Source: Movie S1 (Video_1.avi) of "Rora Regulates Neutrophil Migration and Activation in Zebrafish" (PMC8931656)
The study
The authors overexpress microRNAs in the neutrophils of zebrafish larvae as a way to look for genes involved in neutrophil migration. Here the microRNA is miR-99, and they study cell movement in larvae and in human cells.

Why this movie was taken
It compares spontaneous neutrophil movement, without a wound or infection, in the head mesenchyme of live larvae 3 days post-fertilization. Left panel: vector control line, Tg(lyzC:Dendra2). Right panel: miR-99 line, with the microRNA gene placed in an intron of the Dendra2 reporter. The lyzC promoter drives expression in neutrophils, so green (Dendra2) marks neutrophils carrying the transgene. Fluorescence is a maximum intensity projection from confocal stacks, overlaid on a single bright-field slice (grey). Coloured dots and lines are tracks of individual cells added by software (MTrackJ). One frame per minute for about 30 min; the printed clock runs from 00:00 to 00:29. Scale bar 100 µm according to the movie legend.

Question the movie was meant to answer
How do neutrophils move in the head of miR-99 larvae compared with vector control larvae?

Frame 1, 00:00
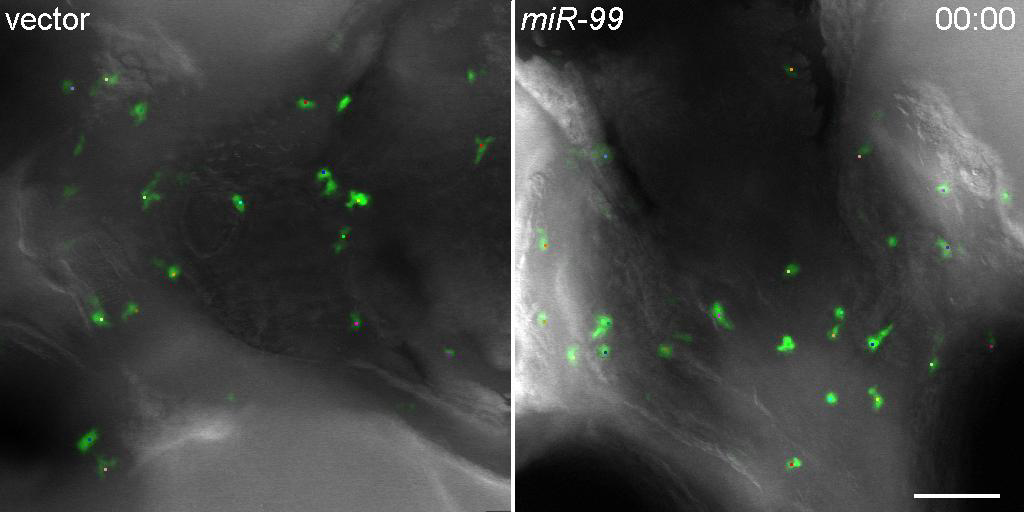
Neutrophils in both larvae are scattered singly or in small groups through the head tissue, patrolling mesenchyme that has been neither wounded nor infected. From other work, such cells crawl amoeboidly: Rac2 and PI3K signalling drives actin polymerisation into a leading pseudopod [PMC5719257], while RhoA and myosin II contract the rear. Confinement between cells and matrix, or adhesion, provides traction; in uninjured larval heads the β2 integrin subunit CD18 is largely dispensable for this wandering [PMC8453019]. Without a strong chemoattractant source, the cells largely set their own polarity, so the speed of this wandering tests the motility machinery itself. MicroRNAs lower the output of target mRNAs, so a change in the miR-99 larva would point to targets that movement needs. Dendra2 from the lyzC promoter reports that the transgene is on in these cells; because miR-99 sits in the reporter's intron, the signal implies its precursor is transcribed, but does not measure mature miR-99 or target repression.

Roughly twenty labelled neutrophils are present in each head, so miR-99 has not evidently kept them from populating this tissue. Several control cells are elongated, lobed or forked, as expected of cells extending pseudopods. Many miR-99 cells look compact, but a few are stretched, one with a long extension, so they can still deform. One time point shows shape, not speed; the tracks have yet to grow.

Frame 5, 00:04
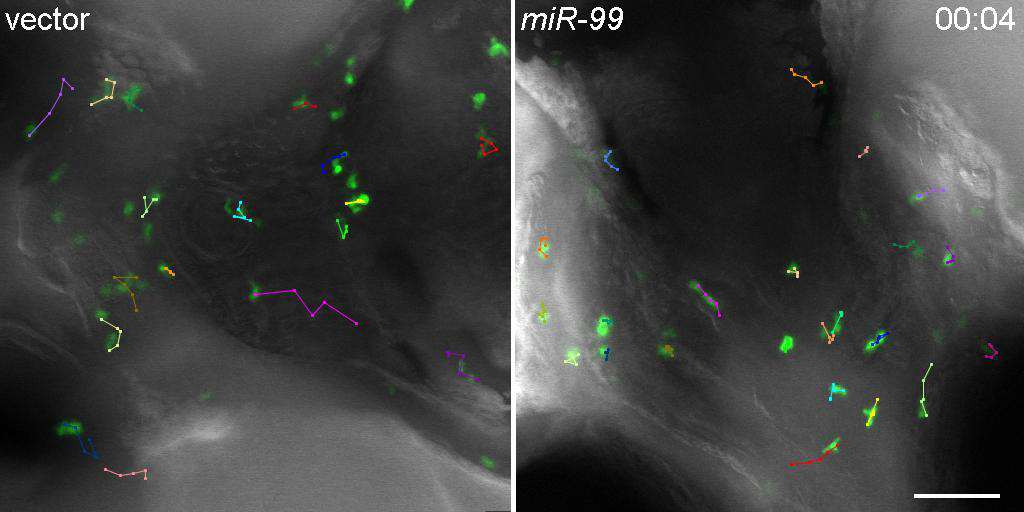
The neutrophils in both larvae are crawling, but over these four minutes more of the control cells relocate, while many miR-99 cells probe in place. The Dendra2 signal itself shows this without the tracks: only about 8% of the control signal still overlaps the starting positions, against about 25% in the miR-99 larva. One control cell zigzags to a point roughly 120 µm away, and another leaves its starting site by about 70 µm; others turn back within a cell length or two, and new neutrophils come into view at the margin of the field. Such turning suits cells that repeatedly form a new actin-rich front without a shared chemical gradient. The zigzagging cell averages about 35 µm per minute along its path, far above the mean of 6 µm per minute reported in uninjured heads at 5 days [PMC8453019]; Dendra2 lies at or beside every linked point, so a genuine fast run is likelier than a wrong link.

In the miR-99 larva, several cells barely leave their starting points, and the one with the long extension shortens it with little net travel. Yet two stretch and advance about 55 to 60 µm, so polarity and contraction are not abolished. If the difference persists, reduced persistence or traction is a plausible guess; four minutes cannot settle it.

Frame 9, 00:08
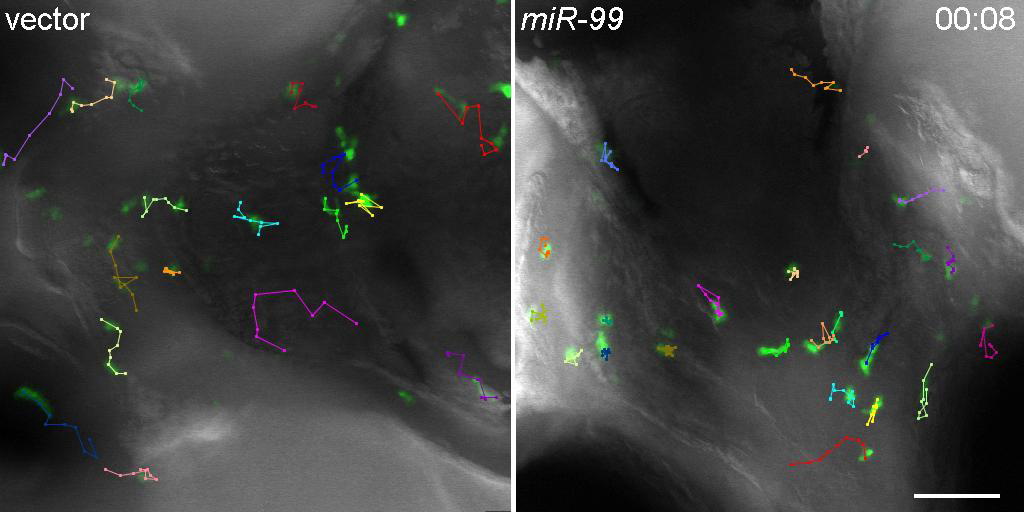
Both populations keep remodelling their shape, but more control neutrophils turn protrusion into travel, so the early difference now extends over eight minutes: about ten of the 17 control tracks already span more than 60 µm, against two of 23 in the miR-99 larva. The control cell that zigzagged turns sharply and goes about 70 µm further, its Dendra2 fading at the end, while another stretches into a crescent and moves across the dark disc that is probably the eye. Other controls shuttle back and forth or barely move, as expected when each cell repolarises on its own. One apparent 40 µm jump near the opposite margin is doubtful, because two neutrophils overlap there and may have been exchanged.

In the miR-99 larva, several neutrophils revisit nearly the same spot and draw tight knots. One compact cell stretches from about 00:06 with little relocation, and another reverses along its own path. A third follows a curve, then rounds up. Actin-driven protrusion therefore still works; the cells probably fall short in holding one front, gripping the matrix or pulling up the rear, though local tissue confinement could contribute.

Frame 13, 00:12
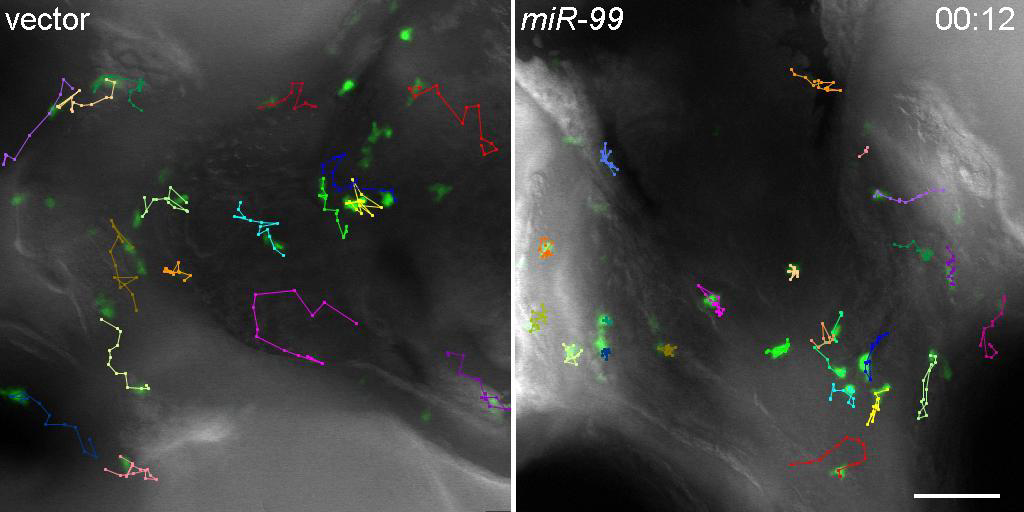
The control neutrophils still turn more of their protrusive activity into displacement. One untracked cell, first seen at the margin of the field away from the probable eye, covers about 95 µm. It moves fastest in the first two minutes, near 35 µm per minute, then slows and changes shape. A second forks its front and draws out into a long, lobed body as it advances, which suggests competing pseudopods pulling ahead of a slower rear. Two neutrophils that overlapped in the middle of the tissue separate, with one moving off and rounding up while the other stays put. The zigzagging cell's track continues over only faint Dendra2, so it has probably sunk away from the imaged depth and its later path is less certain.

Many miR-99 neutrophils add only to tight knots, and one shortens in place. Others do travel: the curving cell goes on about 40 µm, and several near it stretch or reverse. One track appears to jump to a neighbouring cell at 00:09, so part of its length is not real travel. The miR-99 effect therefore looks partial and variable, perhaps reflecting uneven target repression or local tissue.

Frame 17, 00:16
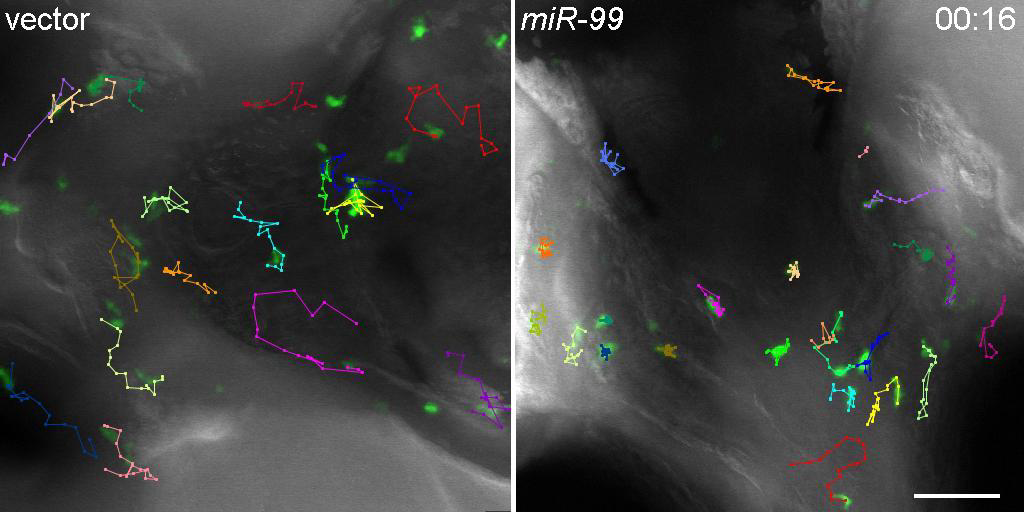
The control neutrophils continue to relocate, and several now converge. The compact cell that left its overlapping partner turns back, while the fast runner from the margin stretches and apparently travels in a further 70 µm; by 00:16 they form one crowded patch around the cell that stayed. The earlier separation was therefore brief. Two cells arriving from different distances make local attraction between neutrophils plausible, but chance meetings or overlap in projected depth could do this too, and identities may be exchanged in the crowd. Elsewhere, one tracked control neutrophil covers about 70 µm, fastest in the first minute, then slows and pauses, though it overlaps a lobed neighbour at 00:14 and the two may have been exchanged. Another reaches the end of a run, then rounds up and doubles back.

Several miR-99 neutrophils still rework their outlines without leaving their sites, including one bright cell that puts out short protrusions. The exceptions persist: the curving cell advances another 35 µm or so, and a neighbour elongates, then bends sharply. Protrusion is thus preserved, while sustained translocation is limited in many cells, still suggesting weak persistence or traction.

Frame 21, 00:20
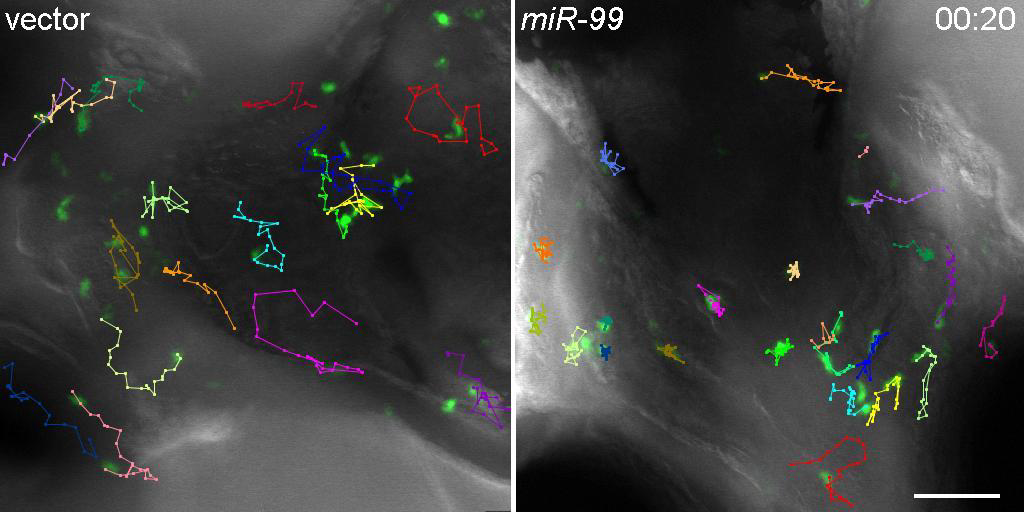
The control neutrophils in the crowded patch partly come apart, so their convergence at 00:16 does not grow into a larger cluster. From 00:17 to 00:19 one cell pulls away from its neighbour and becomes compact, while others leave on the opposite side; two remain side by side at 00:20. Their identities are uncertain, and one track ends at 00:20 without clear Dendra2 beneath it. Another control cell hooks around, consistent with repolarisation. One that had shuttled near its start now runs about 55 µm toward the dark disc that is probably the eye, so the same cell can switch from local searching to persistent crawling. An untracked cell elongates as it crosses about 60 µm, near 15 µm per minute, showing independently of the tracks that control cells can relocate quickly.

Most miR-99 neutrophils still add little to their tight knots. Yet the cell that followed the long curve reverses and travels about 35 µm, and another advances roughly 30 µm after shuttling along a line. These cells can still build a new front and move their bodies, so miR-99 probably reduces how often or how long protrusion becomes productive crawling.

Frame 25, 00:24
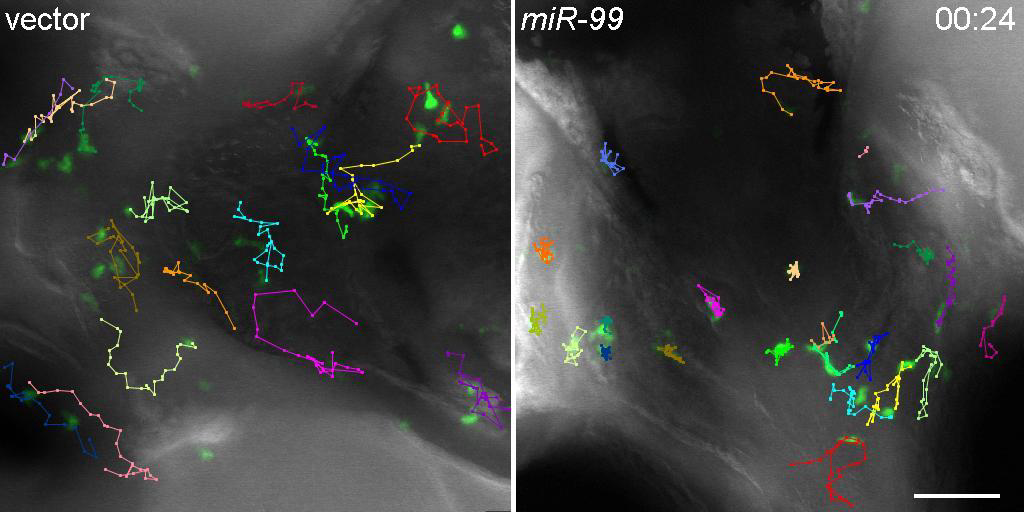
The control neutrophils keep alternating between directed runs and local repolarisation. One leaves the crowded patch and covers about 55 µm, stretching out and moving fastest until 00:22, then slowing near two brighter neutrophils; one of these, untracked, has itself moved some 40 µm toward the other. Meanwhile a lobed neutrophil that had wandered above the old patch moves down into it, a newcomer rather than one of the cells that left. These meetings could reflect local attraction, but chance encounters or overlap in depth remain possible. The control cell running toward the probable eye continues steadily for about 50 µm, making more than 100 µm in eight minutes with one front largely maintained. One mid-tissue run is uncertain because two weakly labelled patches meet and then separate.

Most miR-99 neutrophils still only tighten their knots. However, the cell that had reversed turns again, elongates and travels about 50 µm, and another track curves away by a similar distance, though with little visible Dendra2. The motility machinery can therefore still power sustained crawling; fewer miR-99 cells appear to engage it, perhaps because they stabilise a front less often or grip less well.

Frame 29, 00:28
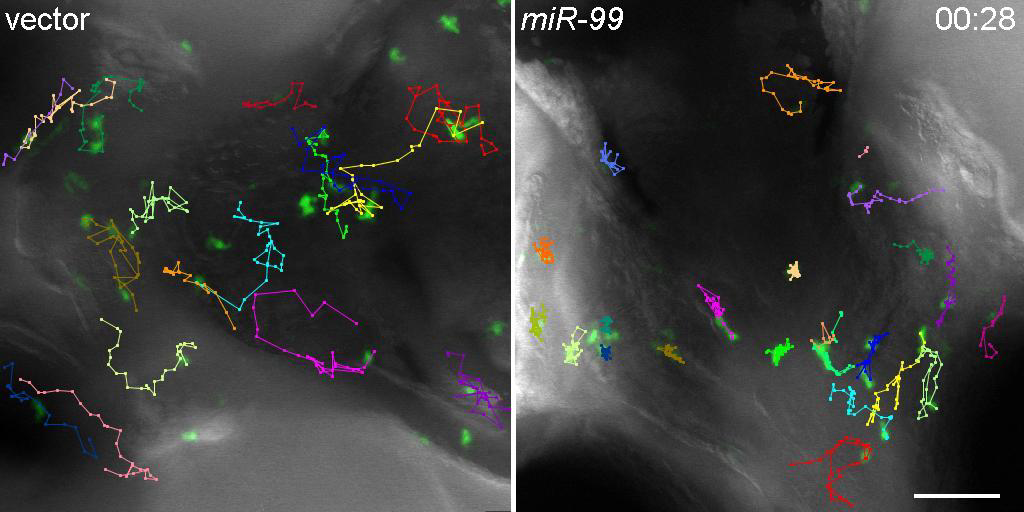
The control neutrophils again mix brief encounters with fast runs. At 00:25 the cell that left the old patch meets the two brighter neutrophils, and by 00:26 one has broken away, covering about 60 µm by 00:28. The tracked cell is linked across 46 µm into the group, but a shorter link would make it the one that left, so this track's identity is doubtful. The old patch also sheds a cell at 00:26 to 00:27; by 00:28 a large, lobed patch stands nearby, and a small compact neutrophil seen about 40 µm away at 00:27 has left its place, so two cells probably overlap there. Such loose, reversible contacts argue against stable swarming. Another control cell curves more than 70 µm across the tissue, with only weak Dendra2. Near the probable eye, an untracked neutrophil moves about 40 µm along nearly the path that another took between 00:02 and 00:08, which hints at a preferred route through the tissue.

In the miR-99 larva, one previously local neutrophil draws out a slender extension from about 00:26, yet its body follows only slightly. Another advances about 35 µm and the curving cell about 30 µm, while most still fill their knots. Across nearly half an hour, the miR-99 cells protrude but translocate less often, most consistent with poor front persistence, grip or rear retraction; tracks alone cannot distinguish these, nor can one larva per line exclude tissue differences.

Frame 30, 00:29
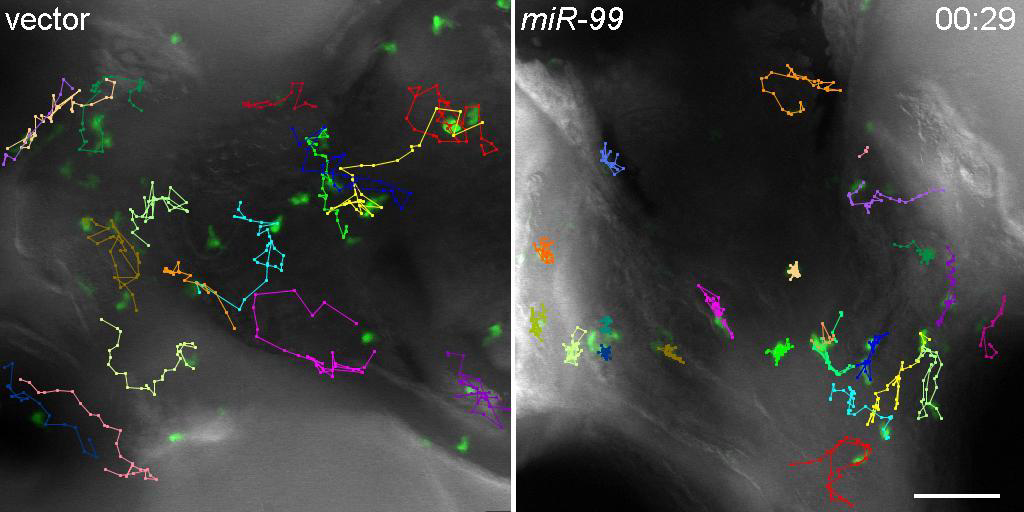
In this last minute the control neutrophils again turn shape change into displacement. The large, lobed patch beside the old meeting site is replaced by two smaller Dendra2 patches about 40 µm apart. The simplest reading is that the two neutrophils that had come together at 00:28 separated again within a minute, although one fast cell plus a newcomer is possible. Another control cell leaves the tissue margin, moving about 20 µm away from the track drawn for it, and changes from elongated to compact, as if its rear has caught up with its front. A mid-tissue neighbour redirects its protrusion with little travel, so control cells also repolarise in place.

The miR-99 neutrophils mostly stay local; the one on the long, curved path shifts only about 10 µm, and the slender extension seen at 00:28 leads to no clear advance. Overall, miR-99 cells still protrude and sometimes run, but relocate less often: all 17 control tracks now span more than 60 µm, against ten of the 23 miR-99 tracks. Repression of genes supporting front persistence, traction or rear retraction would fit, but this movie cannot identify which.

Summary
Neutrophils in unwounded head mesenchyme crawl by extending an actin-rich front, gripping or pushing on their surroundings, and pulling in the rear (mechanism known from other work). At 00:00 labelled cells populate both heads. By 00:08 many control cells have relocated, turning sharply and repolarising individually. Through 00:16 and 00:24 they alternate runs with pauses; several crowd together near 00:16, and that group later loosens, receives a newcomer and exchanges members. One control cell shuttles locally, then runs more than 100 µm between 00:16 and 00:24. By 00:29 all 17 control tracks span more than 60 µm, although several fold back on themselves. In the miR-99 larva, about half of the tracked cells change outline within tight knots throughout, while ten of 23 tracks span more than 60 µm: one cell follows a long curve by 00:16, reverses, and is back near its earlier route by 00:24 to 00:29. Protrusion, body movement and turning therefore all remain possible. miR-99 probably represses targets that help make protrusion productive, through front persistence, traction or rear retraction, but neither repression nor forces are visible here.

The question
In this movie, miR-99 neutrophils move less than vector controls: more stay near their starting sites, and fewer make long or fast runs, though they still protrude and some travel well. The median track span is about 54 µm against about 128 µm. The Dendra2 signal agrees without using the tracks: over four minutes about 8 to 19% of it overlaps itself in the control and about 16 to 38% in the miR-99 larva, in every interval. The difference is visible by 00:08, persists at 00:16 and 00:24, and is plainest in the accumulated tracks at 00:29. The movie answers the question partly. The direction is clear for these two larvae, but exact speeds are not, because projection hides depth, one-minute sampling permits identity swaps in both larvae, and some control tracks have little Dendra2 beneath them. One larva per line, in differently arranged tissue, cannot by itself establish a general effect or its cause, although the legend calls it representative of three experiments with three fish per group.

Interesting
1. Control neutrophils reuse paths. Two tracks near the tissue margin nearly overlap, one laid down by 00:08 and the other by 00:24, and near the probable eye an untracked neutrophil follows between 00:20 and 00:28 nearly the route another took by 00:08. The cells may share a matrix channel or vessel-associated route. The repetition is moderately certain, its cause unknown; image labelled vessels and matrix in three dimensions at shorter intervals.

2. Control neutrophils meet and separate around 00:16 to 00:29, without stable swarming. A cell that entered at the margin apparently ran about 160 µm between 00:08 and 00:15 and ended in the patch that formed by 00:16. Brief attraction or chance contact could explain this. The crowding is fairly certain, contact and attraction are not; photoconvert single Dendra2 cells, compare encounters with randomised tracks, and block candidate signals such as LTB4.

3. The miR-99 cells differ strongly, and partly by place: eight of the ten wide-ranging tracks lie in one half of the field, while nine of the 13 local ones lie in the other. Local confinement or depth could therefore contribute, as could uneven target repression. The heterogeneity is moderately certain, its cause unknown; measure mature miR-99 activity with a sensor in single cells, image actin and myosin, and transplant miR-99 and control neutrophils into the same larva.

